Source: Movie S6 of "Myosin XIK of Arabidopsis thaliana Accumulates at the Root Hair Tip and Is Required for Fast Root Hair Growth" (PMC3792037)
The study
The authors compare root hairs of wild-type plants and xik mutants, which lack myosin XIK, by live imaging. They examine growth, actin and vesicle markers, and use a YFP-tagged XIK to study where the motor is found in the cell.

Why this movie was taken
It is part of a search for the structures XIK may be associated with. One root hair of a double transgenic seedling is filmed by wide-field epifluorescence. Green is YFP-XIK, expressed from the XIK promoter in the xik-3 mutant background. Magenta is CFP-RabA4b, expressed from a d35S promoter; RabA4b is a small GTPase used to label a class of presumed secretory vesicles. (The caption calls magenta 'CFP-XIK', apparently a misprint.) It is a single merged panel. The two colours were captured one after the other, one pair every 1 s, 180 frames, so about 3 min. No clock or scale bar is visible. No drug treatment is mentioned.

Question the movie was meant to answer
Where is each of the two signals in the root hair, how far do they overlap, and does either change over time?

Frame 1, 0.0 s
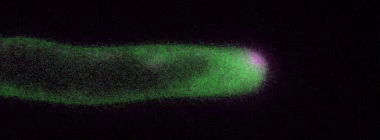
A root hair is a single epidermal cell that elongates only at its tip, where secretory vesicles deliver membrane and wall material. In root hairs generally, actin cables carry organelles along the shank and fine actin occupies the region near the apex, while myosin XI motors walk on actin and drive much of this traffic. RabA4b marks presumed secretory vesicles, which in other work gather at the apex of growing hairs and disperse when growth stops. The movie asks whether XIK sits with those vesicles, and whether the two vary together.

Here the hair has the layout of an elongating cell: cytoplasm fills the apical region, and behind it a large vacuole, seen as the dim core, confines the cytoplasm to a thin layer along the walls. YFP-XIK occupies all this cytoplasm and looks strongest toward the tip, though wide-field light sums through the cell, so thicker cytoplasm alone could brighten it. CFP-RabA4b is far more restricted, forming a compact cap on one flank of the dome. The pale cap suggests both proteins are present there, but not that they share vesicles. The off-centre cap probably marks where secretion is now focused, perhaps the direction of coming growth; one frame cannot show growth. A faint patch beside the vacuole may be an organelle cluster or a cytoplasmic strand.

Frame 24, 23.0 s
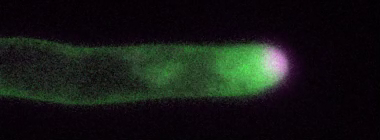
The root hair is actively elongating: the dome advances steadily by about two-fifths of a hair width while the bends of the shank stay put, so new surface is being added at the tip. That is about one width a minute. Growing hairs in the study's single-marker movies add only about 0.2, and other Arabidopsis hairs peak near 1.7 µm/min (PMC7504304), so the stated timing may be too short.

Growth tilts by about 10° from the shank axis, toward the flank that held the RabA4b cap. The cap reaches the apex within about 3 s, but leans back to that flank near 10, 14 and 23 s while growing larger and brighter. The vesicle pool is therefore mobile, probably fills faster than it fuses or recycles, and is biased toward the side where the hair turns.

The vacuole withdraws from about 4 s, and the XIK-rich apical plug nearly doubles in length by 20 s. YFP-XIK also brightens, most just behind the cap and with overlap inside it, so motors may be accumulating as well as cytoplasm. At 20–23 s a tongue of this cytoplasm is drawn out and pinches off as a mass that moves rearward, leaving a shorter plug; streaming is the likely cause.

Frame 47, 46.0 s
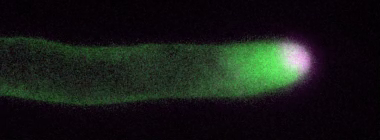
The root hair keeps elongating at an unchanged rate, adding another two-fifths of a hair width, and it continues its gentle turn toward the flank that first held the RabA4b cap, still about 10° off the shank axis. The cap passes near the middle of the dome at about 27 s and 38–42 s, but returns to that flank around 33–36 s and again at the end, so on average it sits on the side of the turn. Secretion focused there would add wall preferentially on that side, although a dome already turning could also carry the cap with it.

The RabA4b cap persists at the advancing apex and ends clearly larger and brighter, so supply has outpaced loss by fusion and recycling.

YFP-XIK stays concentrated just behind and extends into the cap, where overlap varies within seconds without a clear trend. The two proteins share a growth zone, but not one identical distribution. The detached cytoplasmic mass loses its separate outline as XIK-rich cytoplasm spreads back until about 32 s and then compacts; vacuole remodelling and streaming are probably responsible, so some YFP brightening reflects cytoplasm volume rather than motor recruitment.

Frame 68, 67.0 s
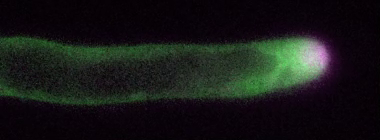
The vacuole pushes toward the apex while the root hair keeps elongating by nearly a third of a hair width, still tilted about 10° toward the same flank. Growth slows by about 15%, apparently near 50–56 s. That precedes the vacuole's entry, so the vacuole is unlikely to be the cause.

XIK-rich cytoplasm first spreads back. From about 60 s a dim lobe, continuous with the vacuolar core, advances along the favoured flank faster than the tip grows, leaving a thicker band of cytoplasm along the opposite wall and a shorter apical plug. YFP-XIK in the remaining plug dims only by about a tenth, while the total over the apical two hair widths falls by about a fifth. Displaced cytoplasm probably explains most of this loss, although motors may also have redistributed. Growth holds its new rate as the plug shortens, but much XIK remains behind the cap, so the scene does not test whether growth needs it.

The RabA4b cap stays apical, biased toward the flank the hair is turning to. It brightens and overlaps most with XIK near 53 s, is RabA4b-dominated at 64 s, and by 67 s is fainter and more diffuse. Supply, fusion and recycling probably fluctuate around a balance.

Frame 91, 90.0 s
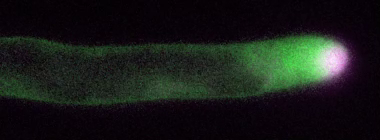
The vacuole withdraws from the tip and XIK-rich cytoplasm refills the apical region, while the root hair adds about a third of a hair width at an essentially unchanged rate. The vacuolar lobe retreats in fits and starts, and by 86 s a sharp boundary leaves an apical plug much longer than at 67 s, nearly twice as long on the flank the lobe had entered. YFP-XIK in the plug brightens by about a tenth as cytoplasm along the favoured wall of the shank thins and dims; the opposite wall does not. Forward movement of cytoplasm along that flank probably explains much of the gain, perhaps with motor recruitment as well. Refilling does not speed growth.

The hair now straightens: its growth axis swings back from about 10° to within a few degrees of the shank axis. The RabA4b cap recompacts by 71 s and is more centred on average than before, although it swings toward the favoured flank at 82 s before returning to the apex by 86 s. This fits cap position and growth direction changing together over tens of seconds, with brief excursions averaged out.

Overlap also fluctuates: the cap is RabA4b-dominated at 86 s, then larger, brighter and richer in XIK at 90 s. The vesicle pool has recovered, but shared vesicles remain unproven.

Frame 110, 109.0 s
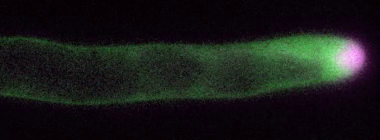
The root hair keeps elongating, by just over a quarter of a hair width at a similar rate and nearly straight, while the vacuole again invades the subapical cytoplasm. XIK-rich cytoplasm still fills the plug until about 100 s. By 106 s a dim vacuolar lobe has entered along the flank away from the earlier turn, and by 109 s it leaves a much shorter apical plug and a thicker XIK-rich band on the opposite flank. Displacement of cytoplasm probably explains most of the subapical YFP-XIK loss. This advance resembles the one at 60–67 s but takes the other flank, so the lobe has no fixed side, and two do not establish a rhythm.

The RabA4b cap now sits close to the middle of the dome on average, as expected if its position and growth direction are linked. It swings briefly to the lobe's flank at 103 s, then recentres by 106 s without deflecting growth. During that swing, YFP-XIK occupies dome cytoplasm that RabA4b has largely vacated, suggesting that much XIK is not on these vesicles, although sequential capture could exaggerate the mismatch. At 109 s RabA4b again dominates the front and overlaps XIK mainly at the cap's rear.

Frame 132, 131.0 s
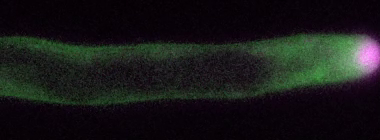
XIK-rich cytoplasm spreads out behind the apex while the RabA4b vesicle pool holds and the root hair keeps elongating, by about a fifth of a hair width before its apex meets the field edge near 127 s. The vacuolar lobe widens across the hair by 113 s, leaving a short, XIK-bright plug. Until about 121 s a transverse bridge of cytoplasm separates this lobe from the main vacuolar core, so it may be a distinct compartment or a lobe joined outside the focal plane. The bridge fades as the lobe withdraws, quickest after 124 s, and the visible plug about doubles in length.

Unlike the refilling at 86–90 s, YFP-XIK dims by nearly a fifth through the longer plug by 131 s, while cytoplasm just behind it thickens and brightens. Total YFP-XIK over the apical two hair widths hardly changes, and the walls stay as sharp, so the same XIK has probably spread rearward with streaming cytoplasm rather than left the tip or gone out of focus.

The RabA4b cap is large and XIK-rich at 113 s and richest in XIK at 124 s. By 127 s it is compact, RabA4b-dominated and swung toward the favoured flank; at 131 s it recentres, still bright. Vesicle retention thus does not track subapical XIK from second to second, though XIK could still support delivery over longer times.

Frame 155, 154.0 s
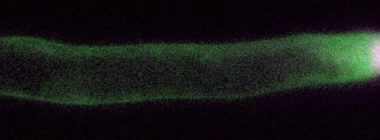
XIK re-concentrates behind the vesicle cap while the root hair keeps elongating: the cap's rear advances about a quarter of a hair width and the dome's outline at the field edge keeps widening, although the apex is now out of view. A vacuolar lobe enters by 135 s, again along the flank away from the earlier turn, and spans most of the hair by 139 s. Meanwhile a thick mass of cytoplasm hugs the favoured wall of the shank behind it, probably displaced or streaming material. The lobe then roughly holds position, and the plug slowly lengthens as the tip moves ahead.

YFP-XIK brightens in this plug, most near 150 s just behind the cap, reversing the dilution at 127–131 s. The vacuolar entry at 60–67 s accompanied dimming instead, so vacuole position alone does not set XIK level. Cytoplasm packed forward and motors arriving on actin could both contribute.

The RabA4b cap leans toward the favoured flank, is RabA4b-dominated at 139 s, and turns richer in XIK from 142 s. At about 148–150 s its visible part swings to the other flank, then returns by 152 s. The thin slice at 150–154 s is only its rear, so it cannot show vesicle loss.

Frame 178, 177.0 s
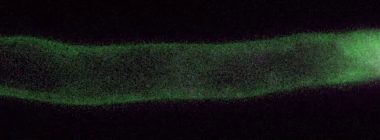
XIK-rich cytoplasm surges rearward, then clears as the vacuole advances again. The apical plug stays compact until about 162 s. A tongue of cytoplasm then extends nearly a hair width back by 169 s, and YFP-XIK dims over much of the lengthened plug after that, consistent with the same XIK spread through more cytoplasm. By 173 s this region thins, and at 177 s a vacuolar lobe leaves a short plug, brightest toward the middle and slightly toward the favoured flank. These shifts far outpace tip growth, so streaming and vacuole remodelling probably drive them. Vacuolar entry now looks recurrent, but its spacing is irregular.

The visible rear of the RabA4b cap shrinks until about 160 s, as expected if the tip keeps moving away; the hair's outline at the field edge is still widening then. From 160 to 168 s a small bright remnant persists at the edge, leaning to the favoured flank at 166 s, instead of continuing to shrink. It fades stepwise after 168 s, and by 177 s the visible cytoplasm is XIK-dominated. Vesicles may have spread back with the surging cytoplasm, or growth may have slowed; with the apex hidden, neither growth rate nor total vesicle content can be judged after about 160 s.

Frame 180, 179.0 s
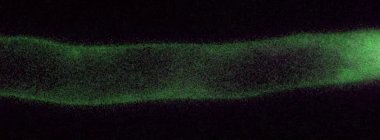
The vacuole continues its forward push into the apical cytoplasm: its core clears by 178 s, and by 179 s a dim wedge reaches into the plug between the two flanks. XIK-rich cytoplasm is left along both walls, as a broad band on the favoured flank and a narrow bright prong on the opposite one, and remains brightest near the apex. Cytoplasm along the opposite wall of the mid-shank also thickens slightly, so streaming is probably redistributing some of it.

The last RabA4b signal at the rear of the cap fades, leaving visible cytoplasm dominated by XIK. Either the tip has carried the cap out of view or vesicles have been withdrawn forward; this view cannot tell them apart.

Across the movie, XIK occupies all the cytoplasm and is enriched subapically, while RabA4b forms a restricted, mobile apical cap. They overlap partially and variably, so a shared growth zone is supported, but XIK riding on RabA4b vesicles is not shown. In root extracts, XI-K membranes do co-fractionate with one RabA4b peak and with exocyst protein Sec6 (PMC3432474), so some association remains plausible.

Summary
A root hair elongates by delivering vesicles to its tip; in other work, myosin XI motors on actin drive much of this traffic. This hair grew by about one and two-thirds hair widths from 0 to 109 s, slowing by about 15% near 50–56 s, while its shank bends stayed fixed. That is four to six times faster, in hair widths, than growing hairs in Movies S1 and S3, so the stated timing may be too short. The RabA4b vesicle pool began on one flank, reached the apex within about 3 s, enlarged by 46 s, then persisted as a mobile cap. The hair turned about 10° toward that first flank from the start until about 67 s, then straightened. YFP-XIK occupied all the cytoplasm and was enriched behind the cap. The vacuole repeatedly invaded this region (60–67, 106–113, 135–139 and 173–179 s), entering along either flank, and withdrew between. XIK-rich cytoplasm lengthened, pinched off (20–23 s), thinned and refilled, partly with these movements, probably through streaming. The apex left view near 127 s; the dome outline and cap rear show growth continuing to about 160 s, after which rate and vesicle content are uncertain.

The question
The movie answers this partly. Location is clear: RabA4b forms a restricted apical cap, whereas XIK extends through the cytoplasm and is enriched just behind and into the cap (46, 109 s). Overlap is partial and concentrated in the cap, often at its rear. Both signals change: the cap moves from flank to apex (0–3 s) and swings at 82, 103, 127 and 148 s; its XIK content rises at 90, 113 and 124 s and falls at 64 and 86 s; subapical XIK rises and falls. Because wide-field light sums through the cell and the channels are sequential, overlap cannot show XIK on individual vesicles, although root XI-K co-fractionates with one RabA4b peak and with Sec6 (PMC3432474). RabA4b content is unmeasurable once the apex is hidden (154, 179 s).

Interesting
1. The vacuole repeatedly enters the subapical cytoplasm, yet visible growth keeps its rate through two advances and one refilling. Growing wild-type hairs keep a highly dynamic tonoplast subapical (PMC3871054), and in Movie S4 latrunculin B lets a vacuole occupy the apex, apical XIK is lost and growth stops. Apical secretion may tolerate a short plug if actin keeps the vacuole out of the dome. I am confident of the movements, less so of their cause. Test: image a tonoplast marker with growth tracking, with and without mild actin disruption.

2. The RabA4b cap swings within seconds, but its average position goes with growth direction: biased to one flank while the hair turns that way (0–67 s), nearly centred when it grows straight (90–109 s). Growth may integrate cap position over time; in *ark1* hairs too, RabA4b follows direction changes (PMC3871054). Confidence is moderate: this is one turn, and at 109–121 s the cap is biased with little turning. Test: correlate cap angle with later curvature in many hairs, adding a fusion reporter and imposed turning cues.

3. Subapical XIK dims by nearly a fifth at 127–131 s while the plug lengthens and the RabA4b cap stays bright, yet total XIK over the apical two hair widths barely changes. Spreading through more cytoplasm probably explains the dimming, so vesicle retention may not need a constant local XIK concentration, although XIK could support slower supply. Confidence is low to moderate. Test: confocal imaging with a free cytoplasmic reference, photobleaching of both proteins, and rapid XIK inactivation.

